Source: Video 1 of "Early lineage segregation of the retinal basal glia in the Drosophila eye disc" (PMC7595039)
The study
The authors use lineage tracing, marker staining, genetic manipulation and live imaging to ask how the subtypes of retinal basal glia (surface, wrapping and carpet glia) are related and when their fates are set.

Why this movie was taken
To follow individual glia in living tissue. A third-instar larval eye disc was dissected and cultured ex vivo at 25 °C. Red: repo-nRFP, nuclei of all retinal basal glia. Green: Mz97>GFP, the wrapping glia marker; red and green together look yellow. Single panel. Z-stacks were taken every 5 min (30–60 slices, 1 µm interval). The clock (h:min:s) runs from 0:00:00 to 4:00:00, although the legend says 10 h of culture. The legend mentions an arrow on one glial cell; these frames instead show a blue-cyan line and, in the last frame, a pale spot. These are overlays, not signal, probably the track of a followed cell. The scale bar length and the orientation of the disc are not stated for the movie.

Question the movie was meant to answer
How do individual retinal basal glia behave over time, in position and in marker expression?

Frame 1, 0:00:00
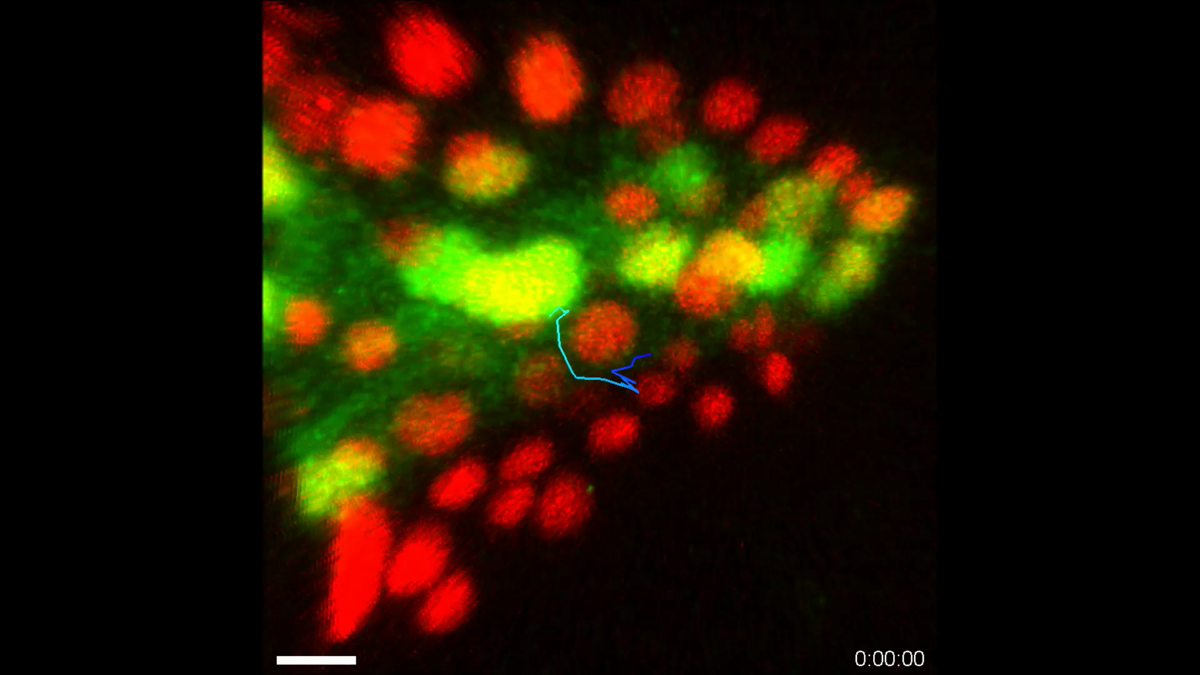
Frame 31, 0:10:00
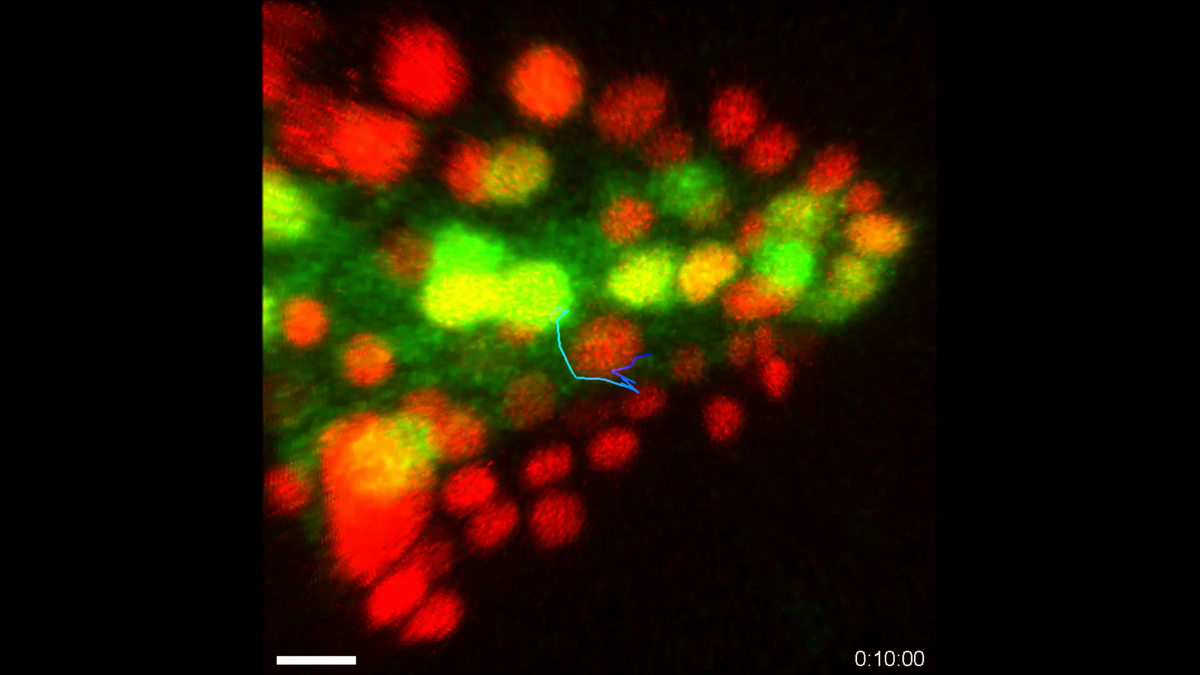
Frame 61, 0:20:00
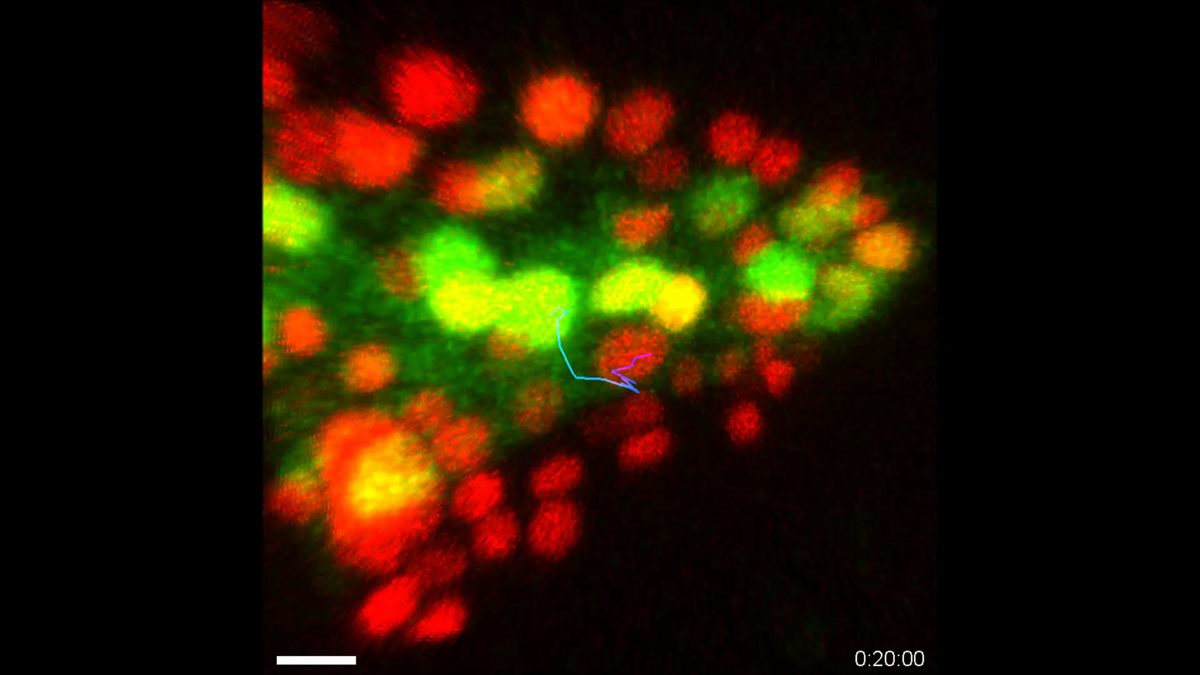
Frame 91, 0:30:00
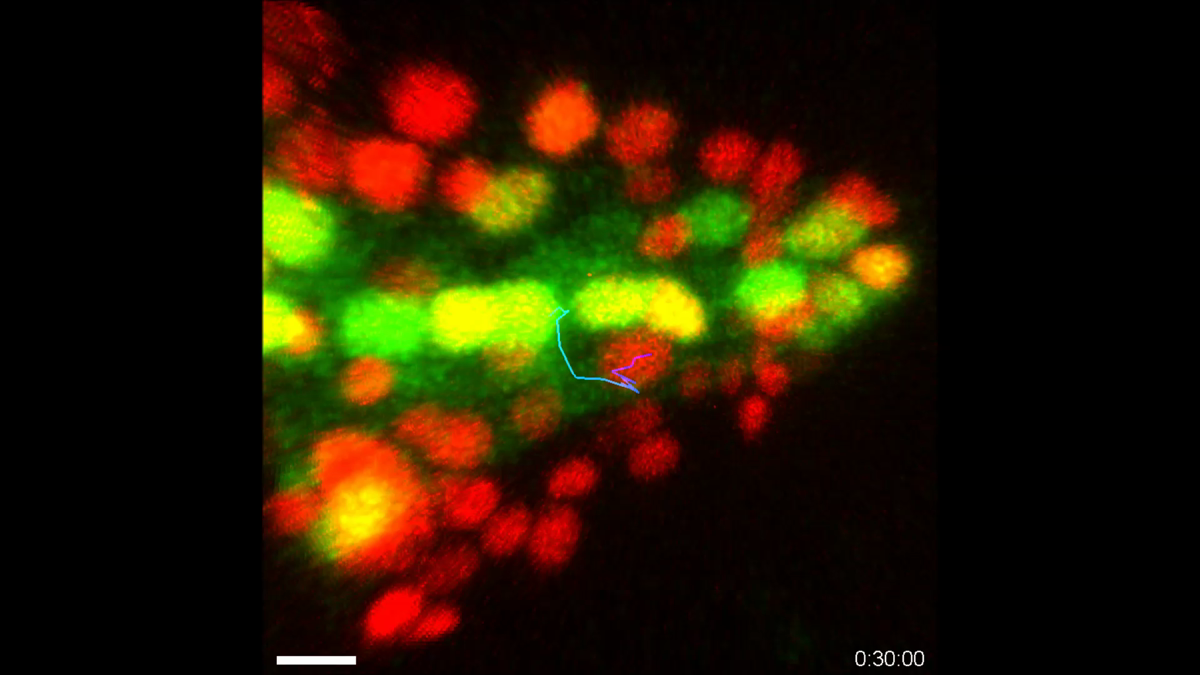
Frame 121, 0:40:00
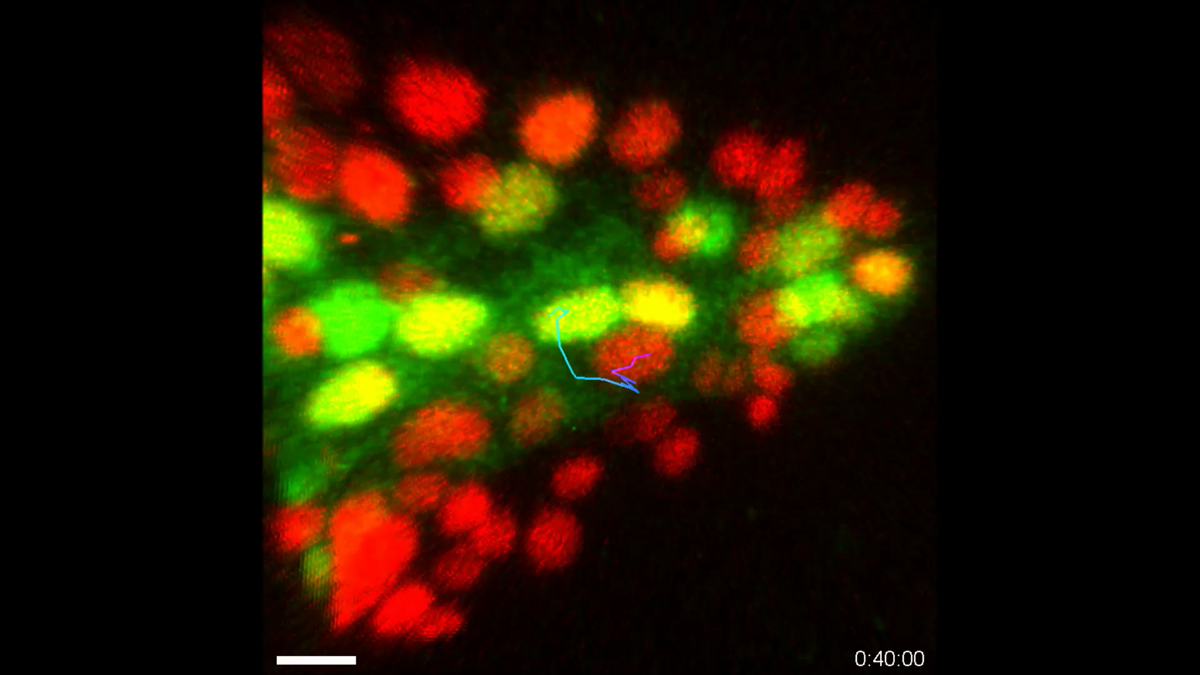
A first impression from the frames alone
Mz97 gain may be a side-biased wave through several glia. Seen: besides the followed cell, the Repo-bright upper-flank cell and the weakly positive cell inside it, two more apparent risers were not singled out in the notes. A large Repo-rich nucleus at the upper broad-end edge goes from Repo-dominated near 1:40 to clearly mixed by 4:00, and a Repo-rich nucleus on the narrow-end side of the upper-flank pair becomes mixed between about 2:00 and 3:30. The lower-flank Repo cluster stays Mz97-poor throughout, which argues against a general gain or exposure change. Inference: several cells on one side may be starting or strengthening the wrapping program within hours, perhaps because axons or an FGF source are nearer there. A tilted explant placing the two sides at different depths is an alternative.

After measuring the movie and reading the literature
More glia gain wrapping marker; no bias detected
In one cultured fly eye disc, two further glial nuclei besides the one the authors followed gain the wrapping-glia marker over hours (one track secure, one probable), but tests on this flattened movie detect neither a wave nor a preference for one side, and the paper already counts such events.

What cannot be settled comes first. A side-biased wave needs 3D slopes for every nucleus, marked axons, known orientation and several discs. Here there is one flattened movie, and the only other movie lacks the Mz97 marker.

Surface glia of the fly eye disc become wrapping glia that ensheath photoreceptor axons. The first reader saw two further nuclei gain the wrapping marker on the upper flank. Both gains are there: 2 of 2, one track secure and one probable. The broad-end nucleus goes from GFP 37 to 208. The narrow-end nucleus goes from a green/red ratio of 0.10 to a peak of 0.48, about half of it haze, with a large jump at 2:00. Both show nucleus-shaped GFP. The same measurement recovers the authors' followed cell (0.23 to 0.98), while two lower-flank nuclei stay at 0.05 or less. A uniform exposure change is therefore excluded. Both cells of the upper pair also strengthen, but they were already positive at the start.

Several cells starting or strengthening the marker within hours is thus supported. The wave and the side bias are not detected. Half-rise times of four cells run from 1:50 to 3:10 without evident spatial order, but four cells cannot exclude a wave. Across linked 10-minute steps, mean contrast gain is 0.035 per hour in the upper half (356 steps) and 0.051 in the lower (367), with overlapping intervals that both include zero. The test does register the broad-end riser at 0.134 per hour, yet could miss a few risers among many silent nuclei. Silent nuclei fell more in the lower half, but axon haze inflates that count.

Some results favour a bias: the four named risers are all upper, the two lower controls are flat, and an upper outer nucleus creeps from 0.02 to 0.10 where it overlaps a neighbour. The risers were, however, picked by eye.

The simplest account is the staggered surface-to-wrapping transition the paper reports: 33 red-to-yellow cells in this movie and 29.3 +/- 2.6 per disc in three discs, all stated to be apical. A 2016 study from the same group mapped 47 new Mz97 nuclei live. Axon contact and FGF as the trigger are the paper's argument, untested in this movie. The lateral views show strong tilt (33 for the matching plan view), so flank and layer are mixed; whether the silent lower cluster is truly basal remains open. What is left as new is only the time course of a few cells, so interest is low.

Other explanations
1. True upper-side bias or wave, about 10%. For: A, B, C and D all lie in the upper half; L1 and L2 are flat and even E creeps up; lower interior orange nuclei lack nucleus-shaped GFP of their own, which looks like axon haze, so lower-side gains in the automatic measures are inflated. Against: no side difference in linked steps; silent nuclei per frame 16.2 to 14.5 upper and 18.0 to 9.2 lower; strong Mz97 nuclei also lie along the lower side, though not traced to red precursors. The four upper cells were chosen by the first reader, not sampled.
2. Depth or tilt as the main cause, about 5%. For: steep tilt in Fig. 3D. Against: a strong Mz97 nucleus lies deep on the lower side in D'', and GFP rises in A beside flat neighbours.
3. Overlap or identity swap: about 5% for A, 20% for D. For: crowding, and D's jump. Against: GFP fills the nuclear outline over several time points.
4. Global gain change alone: excluded by L1 and L2.

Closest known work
Nearest: PMC7595039 (source, opened): the same movie and the same red-to-yellow events, counted; differs in giving no kinetics or flank comparison. PMC5042436 (opened, passages): live Mz97>H2B-RFP, 86 to 181 nuclei in 20 h, 47 new ones mapped over 8 h, said to arise at the anterior front from Repo+ cells; no side bias or wave within a side in the passages read. PMC6107658 (opened, passages): wrapping-glia membranes keep anterior-posterior and dorsal-ventral order; no onset timing by side in the passages read. Left as new: only intensity curves of a few individual cells, which do not change the known conclusion. Searches found no closer paper.

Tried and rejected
Long automatic tracks: 3 risers of 17 Mz97-low upper tracks, 5 of 19 lower; median slopes -0.01 and 0.34 log2 per h. Rejected as evidence because visible identity swaps and axon haze affect them. Sector medians: lower inner rose, upper inner fell and then partly recovered; confounded by cells changing sector. Silent counts: fell more on the lower side; inflated by haze. Step test: small steps rising were 32% upper and 25% lower, falling 26% and 18%, so both rise and fall are commoner in the upper half; all four zone means have intervals including zero, so the test does not even show a net gain on either side. Hand seeds that missed their nucleus (L1 at 0:30 and 1:00, L2 at 1:00, followed cell at 0:00-0:10) were ignored. The lower-flank controls are 2 nuclei only; their identity within the cluster is approximate.

